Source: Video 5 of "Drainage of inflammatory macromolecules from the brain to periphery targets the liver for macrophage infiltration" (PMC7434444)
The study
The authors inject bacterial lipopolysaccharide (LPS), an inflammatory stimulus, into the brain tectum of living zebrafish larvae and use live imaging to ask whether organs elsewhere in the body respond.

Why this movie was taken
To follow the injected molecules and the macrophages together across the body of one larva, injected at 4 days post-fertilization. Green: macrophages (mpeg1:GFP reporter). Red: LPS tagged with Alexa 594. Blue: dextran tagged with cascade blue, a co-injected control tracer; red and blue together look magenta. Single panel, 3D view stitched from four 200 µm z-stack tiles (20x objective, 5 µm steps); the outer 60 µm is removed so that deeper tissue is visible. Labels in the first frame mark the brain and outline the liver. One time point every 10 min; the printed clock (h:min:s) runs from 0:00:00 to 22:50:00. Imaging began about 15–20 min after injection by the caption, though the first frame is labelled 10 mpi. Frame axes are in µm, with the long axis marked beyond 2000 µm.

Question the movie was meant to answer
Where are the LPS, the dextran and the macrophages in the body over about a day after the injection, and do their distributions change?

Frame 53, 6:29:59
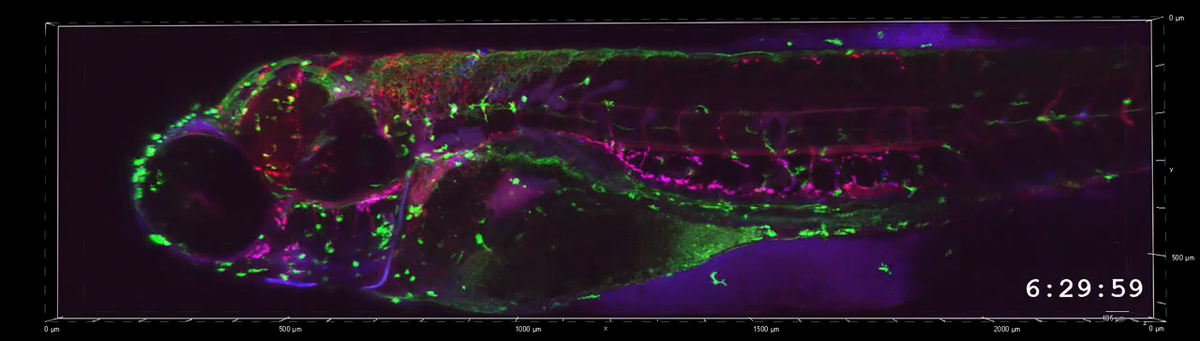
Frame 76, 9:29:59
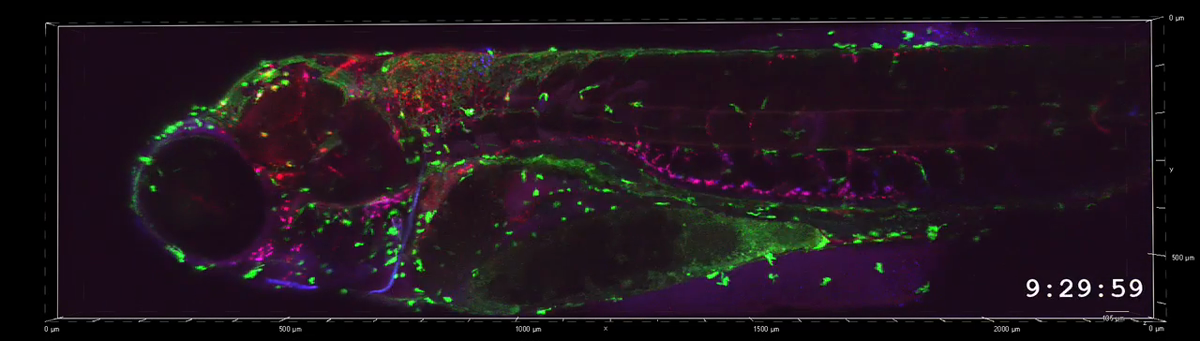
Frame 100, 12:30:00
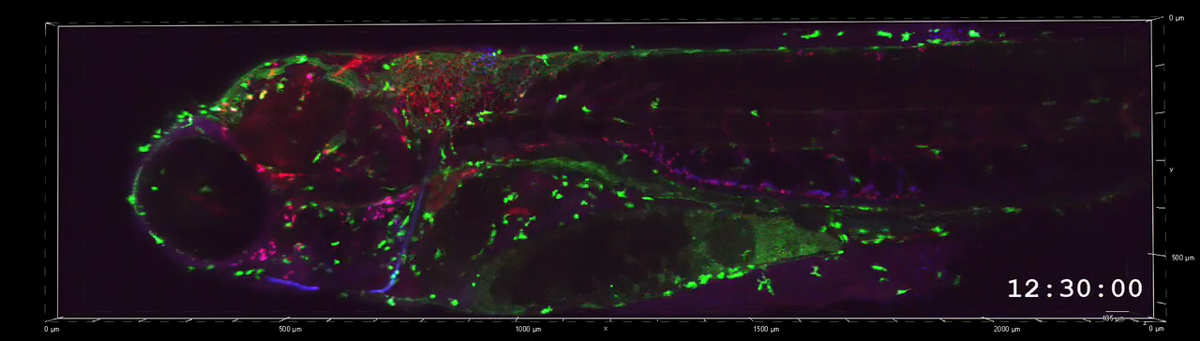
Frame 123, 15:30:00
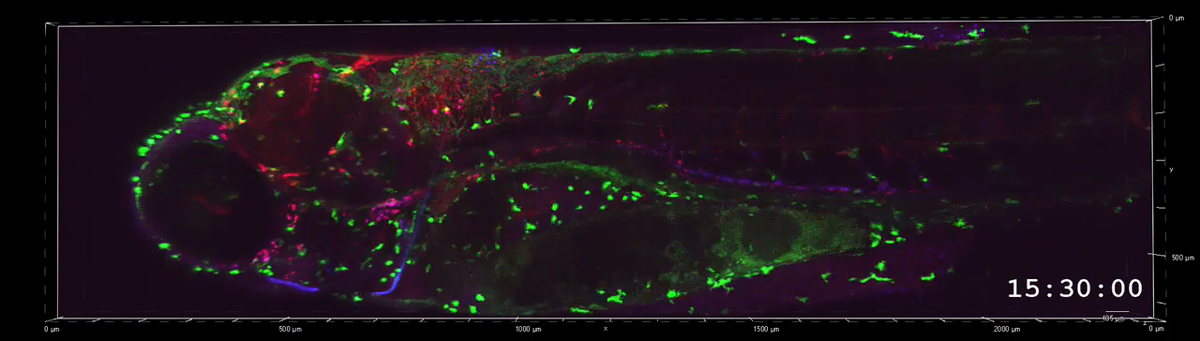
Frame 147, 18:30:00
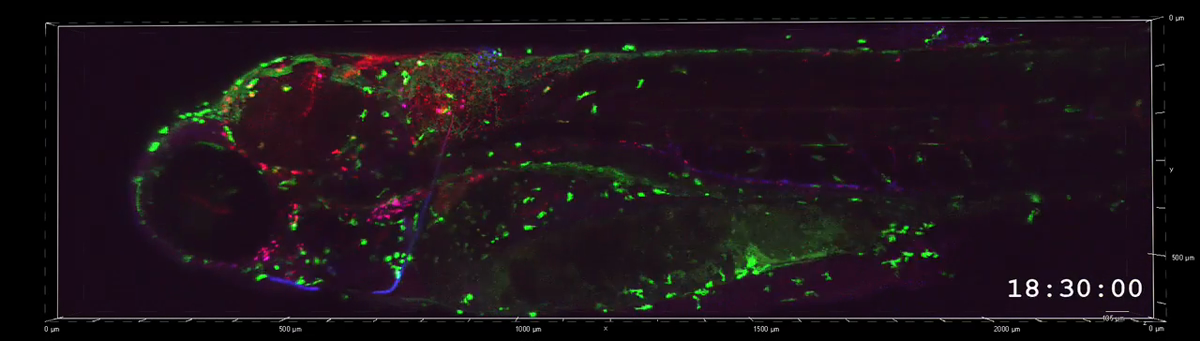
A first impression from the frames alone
Three tracer-collecting sites end the day with different LPS-to-dextran balance. Seen: the cardinal vein turns from LPS-studded to a thin dextran-dominated line by about 14:00, whereas granular patches below the ear and in the jaw keep both tracers to 22:50, under the same illumination series. Inference: scavenger-type cells at different sites degrade, release or store LPS at different rates, so the head could be a long-lived LPS reservoir. Few macrophages overlap the patches, which suggests other holders such as lymphatic or venous endothelium. A trunk depth shift and weak blue autofluorescence remain possible for the vein.

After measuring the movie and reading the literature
Mid-trunk vein loses LPS; head patches keep it
In one fish larva, spots along the middle of the main trunk vein that had taken up both a labelled bacterial toxin and a labelled sugar tracer mostly lost the toxin signal first, whereas patches below the ear and in the jaw still showed the toxin at the end of the day and lost proportionally more of the tracer.

What is missing comes first: this is one larva with one dye pair. No uninjected control, dye swap, cell marker, depth-resolved stack or second two-tracer movie is available, so cause and cell type are untested.

Both injected molecules leave the brain and collect as fixed granules along the posterior cardinal vein and in head patches. The first reader saw the vein become dextran-dominated while the head stayed magenta. That holds, for the mid-trunk vein.

There, the red-to-blue ratio stays near 1.2 until about frame 81 and is 0.5 by frame 124. With display crosstalk removed, LPS reaches half at about 11 h and dextran at about 17 h. After registering the vein over time, 13 of 16 spots lost more LPS than dextran between frames 60 and 100, keeping a median 25% and 78%; three did the reverse. Eleven, later ten, of twelve segments agree. In the head, the ratio rises in three of three patches.

Several measurements narrow this. The anterior curve of the vein fades in both tracers without switching, and other trunk vessel regions show smaller or inconsistent drops. Head LPS is not wholly kept: mean brightness holds below the ear and in the jaw, but summed red falls 43% and 20% from frame 53, against 60% and 53% for blue. The patch behind the eye dims too. Trunk signal falls generally, so absolute vein loss is overstated. Yet a shift should not remove red from spots that remain blue, and the direction survives crosstalk from 0 to 0.35. The faint late line could include autofluorescence or a neighbouring duct.

Why the sites differ is inference. Blood LPS is nearly gone by frame 76-100, while the hindbrain stays a red, dextran-poor store, so continued supply may explain the head without slower breakdown. In the vein, blood dextran falls before blood LPS, yet LPS label is lost first from the spots, which favours tracer-specific processing or release. Fluorescence reports dye, not intact endotoxin. Bright macrophages overlap 0-5% of the LPS-bright pixels in the two main head patches.

The authors map LPS to facial lymphatics, head sinus and cardinal vein at 12 h and show the below-ear patch at 22 h, but nothing seen compares tracer fates. Scavenger endothelium in the cardinal vein is established. Nine searches returned no report of this divergence; that is a limited search. Direct intravenous co-injection with swapped dyes in endothelial reporter fish would separate supply from handling.

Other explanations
1. Continued LPS supply to the head, not storage. For: red, dextran-poor hindbrain store persists; the paper shows brain-to-facial-lymphatic drainage. Against: head granule patterns stay recognisable (100 v 181 r about 0.8), which fits storage without excluding top-up. Not separable here; about 55% as main contributor.
2. Trunk shifts out of the slab or deeper. For: trunk green p99.5 falls 133 to 90 by frame 100, and both tracers fade in the anterior vein and other trunk regions, so absolute loss is overstated. Against: clipping affects both channels, depth should dim blue at least as much as red (established optics), and blue spots remain in place. About 12% as the whole explanation.
3. Blue autofluorescence, or a dextran-filled pronephric or thoracic duct beside the vein. For: late line is smoother, depth is projected, no uninjected larva. Against: blue spots are continuous with early double-labelled spots. About 15% for the ratio change; higher for the last faint line after frame 140.
4. Bleaching or display scaling. Against: same series leaves head-patch mean red and the ventral bar's colour steady. About 3%.
5. Dye detached from LPS. Fluorescence reports dye, not intact or active endotoxin; cannot be excluded and is one form of local processing.

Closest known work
Nearest opened: PMC11561233 (passages). States that zebrafish scavenger endothelial cells lie in the posterior and common cardinal veins and that brain lymphatic endothelial cells act similarly; tests dab2 in uptake. Left as new: order of LPS and dextran label loss in one vein stretch versus head patches.
PMC7434444 (source, passages and figures): same sites take up LPS; no two-tracer comparison over time.
PMC5457137 (opened, passages): brain lymphatic endothelial cells take up 10 kDa dextran and other cargo; no cardinal-vein or LPS comparison in passages found.
PMC8067019 (opened, passages): review of scavenger endothelium and brain lymphatic cells; no comparative LPS loss in passages read.
PMC9665412 (opened by word search, no matching passage; abstract seen): stab2-linked nanoparticle uptake in the caudal vein.
PMC2409441 (abstract only): scavenger endothelium across vertebrates.
PMC5725486 (abstract only): mouse lymphatic endothelium archives antigen for weeks; conceptual parallel only.

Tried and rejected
First spot tracking by centroid jumped between neighbours because the trunk drifts (it gave 14 of 17, not used) and was replaced by whole-vein registration. A box at the anterior vein/pronephros was crossed by the blue bar and macrophages, its ratio falling then rising (1.69, 0.61, 1.29), and was not used. The first hours were not used: dextran is saturated and the ridge finder fails before about frame 15. Bleaching and display drift were tested with the ventral bar and head patches and rejected. GFP-bright macrophages as holders of the two main head patches were tested and rejected. An earlier wording that the mid-trunk result holds for the vein as a whole is withdrawn because the anterior curve does not show it.

